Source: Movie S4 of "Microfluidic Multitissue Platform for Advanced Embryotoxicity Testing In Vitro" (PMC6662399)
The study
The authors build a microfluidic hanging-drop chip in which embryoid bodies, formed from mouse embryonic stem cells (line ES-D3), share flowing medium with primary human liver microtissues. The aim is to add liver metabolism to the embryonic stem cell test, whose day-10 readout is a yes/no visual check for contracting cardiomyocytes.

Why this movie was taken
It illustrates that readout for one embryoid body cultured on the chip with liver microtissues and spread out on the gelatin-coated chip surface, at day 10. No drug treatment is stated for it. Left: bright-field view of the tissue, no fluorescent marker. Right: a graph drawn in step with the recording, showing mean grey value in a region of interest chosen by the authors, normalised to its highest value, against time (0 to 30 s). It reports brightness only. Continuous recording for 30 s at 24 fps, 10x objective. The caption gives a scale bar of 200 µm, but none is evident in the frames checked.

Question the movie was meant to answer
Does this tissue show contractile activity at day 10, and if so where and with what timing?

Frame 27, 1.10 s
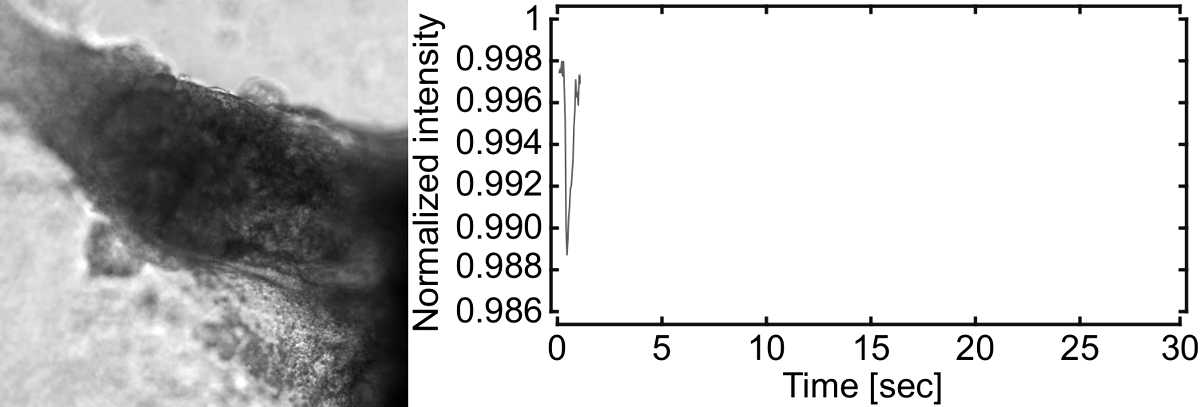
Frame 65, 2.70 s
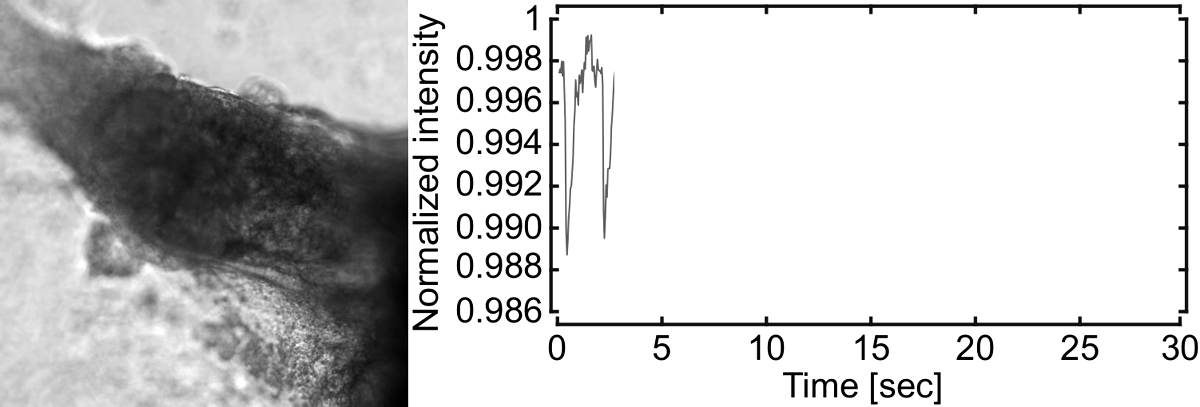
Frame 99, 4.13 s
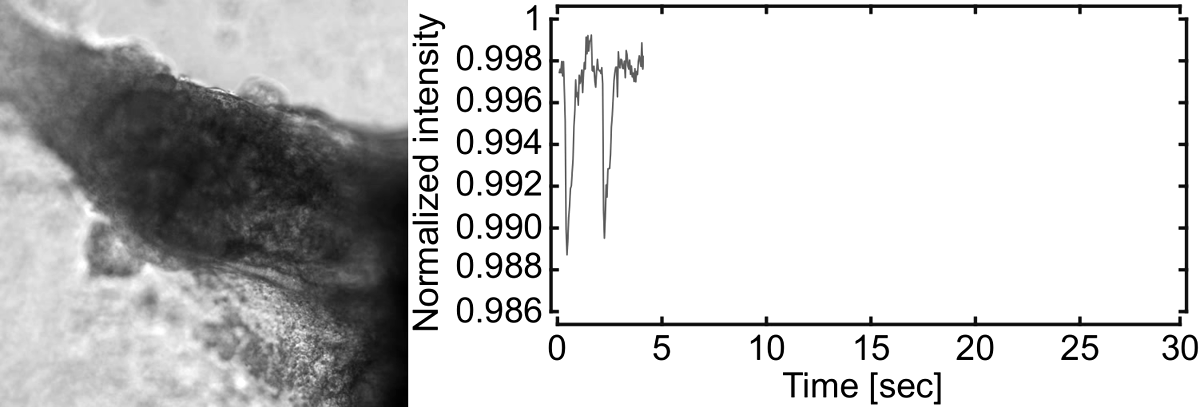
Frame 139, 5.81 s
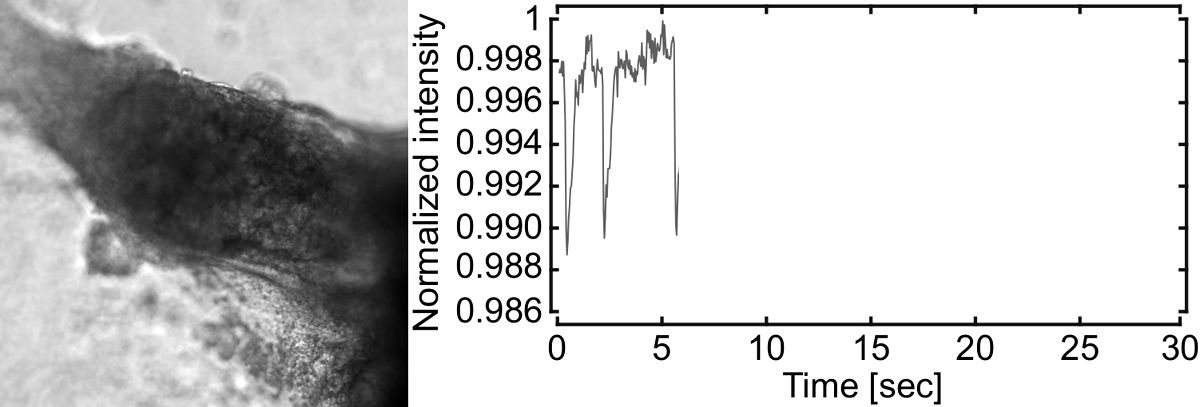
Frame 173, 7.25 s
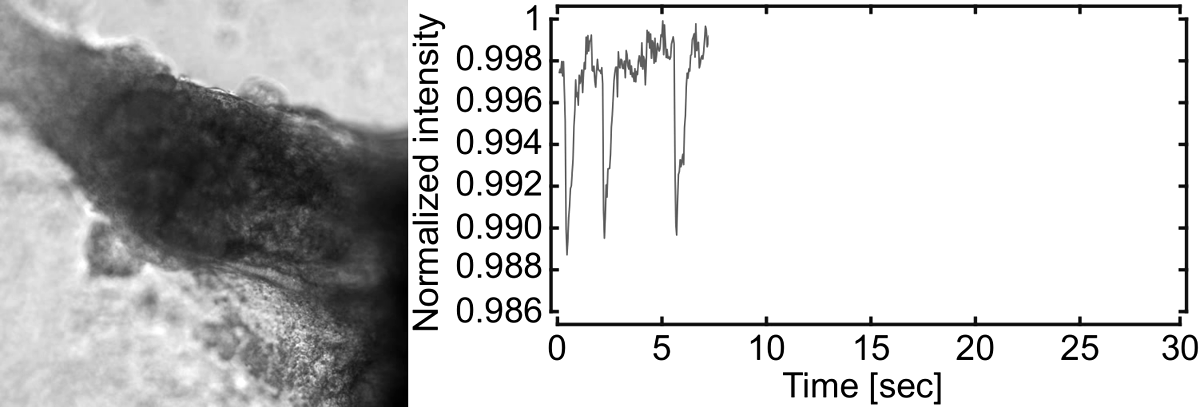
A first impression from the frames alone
The delay between the two groups changes sign but seems to keep a similar size, suggesting slow two-way conduction. Seen: 9 beats are led by the margin and 11 follow or nearly coincide. Most delays given in the notes are about 0.15-0.33 s in either direction. The clear short ones are beat 1 (about 0.1 s) and beat 16 (near zero); exact delays for beats 11 and 17 were not given. Established: two loosely coupled pacemakers drifting against each other should give a continuous spread of delays through zero, whereas one impulse crossing a poorly conducting bridge from either side should give two clusters near plus and minus one transit time, with near-zero values only when both sides fire before the impulse crosses. Inference: the apparent gap around zero favours a slow bridge that conducts both ways. The notes treated both models as equally open, so the delay distribution may separate them without a label.

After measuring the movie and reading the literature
Two beating patches take turns leading each beat
In one spread mouse embryoid body, a small strip at the tissue edge and the main beating mass beat as a pair in 20 of 20 beats, but which one goes first changes irregularly (8 clear beats each way, 4 too close to call) and the gap varies from almost nothing to a third of a second, so the two are linked or share a driver, but a single fixed travel time between them is not supported.

The proposed test came out against the stronger half of the finding. If one impulse crossed a slow bridge from either side, the delays should form two groups with a gap at zero. They do not demonstrably do so. Absolute delays run from 0.01 to 0.33 s, and five of 20 lie within 0.12 s of zero, including a beat whose delay the first reader lacked. A flat spread fits as well as two clusters, and the dip test is not significant, although tight clusters would have been found with over 90% power. Even the longer delays differ more than frame timing allows. Loose clusters cannot be excluded with 20 beats. Mapping, pacing and gap-junction block, which would settle conduction, cannot be run on a bright-field movie.

The other half is real. The movie shows two mechanically distinct groups: the whole dark mass, and a strip along the upper right margin beside the bleb. Optical flow separates them, and the margin twitches once for each of 20 main beats and at no other time, apart from a 21st twitch as the file ends. In margin-led beats the margin moves while the mass is at rest, so this is not recoil. Counting only delays longer than one decoded frame, the margin leads 8 beats, the mass leads 8, and 4 are unresolved; the order of leaders looks random.

The groups are not independent. Intervals range from 0.93 to 3.46 s, yet the groups stay within a third of a second. Shuffled intervals never did so in 20,000 trials, even with the shared pause kept aligned. Mutual entrainment with variable latency is my preferred cause, at about even odds. A hidden driver of both is the main rival: a test of whether a late group restarts its own clock was indecisive and leaned slightly towards a shared clock for the main group. Stretch-triggering is also open.

In the one other beating embryoid body, region 3 always follows region 4 and often skips beats, with no leader exchange. The sign change is thus seen in one of two.

The paper uses this movie as a yes/no example with one trace and does not report the exchange. 'Pacemaker exchange' between joined chick heart fragments is published (PMC7552607), and switching sites of origin are documented in murine and stem-cell cultures. What remains new is a modest one: the same behaviour measured beat by beat between two groups within one embryoid body.

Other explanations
(1) Hidden common driver, perhaps in the opaque mass at right, reaching both groups by paths of variable delay: about 28%. For: explains 1:1 pairing, the shared pause, random leader order (8 switches against 8.0 expected) and the catch-up slope of the main group. Against: needs large independent latency jitter; no driver seen.
(2) Fixed-delay two-way bridge, the reader's model in strict form: about 10%. For: both signs, upper bound near 0.33 s. Against: transit-plus-spontaneous fit puts only 16% of beats at the transit time; excess spread.
(3) Mechanical triggering as the main route: about 9%. For: the groups visibly tug each other; motion is argued to help synchronise atrial fragments in PMC7552607. Against: the main beat gives an immediate large stretch, yet in main-led beats the margin waits 0.08-0.32 s. Not excluded.
(4) Independent drifting pacemakers: <1%; 0 of 20,000 in both shuffle tests.
(5) Artefact or passive recoil: <2%. The margin moves first with the mass at rest; background static; no second twitch during relaxation of margin-led beats.

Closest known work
NEAREST: PMC7552607 (opened, passages read). Attached pairs of chick heart fragments reach 1:1 synchrony with delays mostly <0.2 s; a ventricle-ventricle pair shows a 'pacemaker exchange', attributed to fluctuating intervals and competition for pacemaking, and likened to mutual entrainment of sinoatrial cells. Same: paired tissues, 1:1, leader swap, visible delay, optical flow. LEFT AS NEW: the same behaviour between two groups inside one spread mouse EB, with 20 signed delays measured and about half of the resolved steps switching leader.
PMC9541716 (opened, passages read): murine ventricular cultures; spontaneous activity starts at the edge and its origin switches frequently. Differs: monolayers on electrode arrays.
PMC8920264 (opened, passages read): pacemaker region moved at least twice in 21 of 30 recordings of stem-cell-derived cardiomyocyte monolayers. Differs: 2D, no two-group delay.
PMC3123623 (opened, passages read): cardiomyocytes joined through fibroblasts synchronise with 0.7-11 ms delays; much shorter.
PMC4710702 (opened, search words hit only references), PMC8178324 (opened, passages read): synchronisation in cardiomyocyte clusters; no leader exchange found in what was read.
PMC9135279 (opened, passages read): software detecting pacemaker translocations.

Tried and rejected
Two-peaked delay histogram (dip test, AIC): not supported, weak power for loose clusters. Fixed transit time: not supported. Independent drift: rejected twice. Dependence on previous delay or preceding main interval: none; the correlation with the preceding margin interval (rho 0.55, p=0.015) is discounted because that interval contains the delay. Non-random leader order: none. Reset versus shared clock: undecided. Interval lag-1 correlation: main 0.62 (p=0.006), margin 0.22, so no sign of the negative correlation expected from pure jitter around a regular clock, though slow rate changes could mask it. Recoil and flow artefact: rejected. Leader exchange in S5: not found. A check failed through a sign error and was redone as a check.

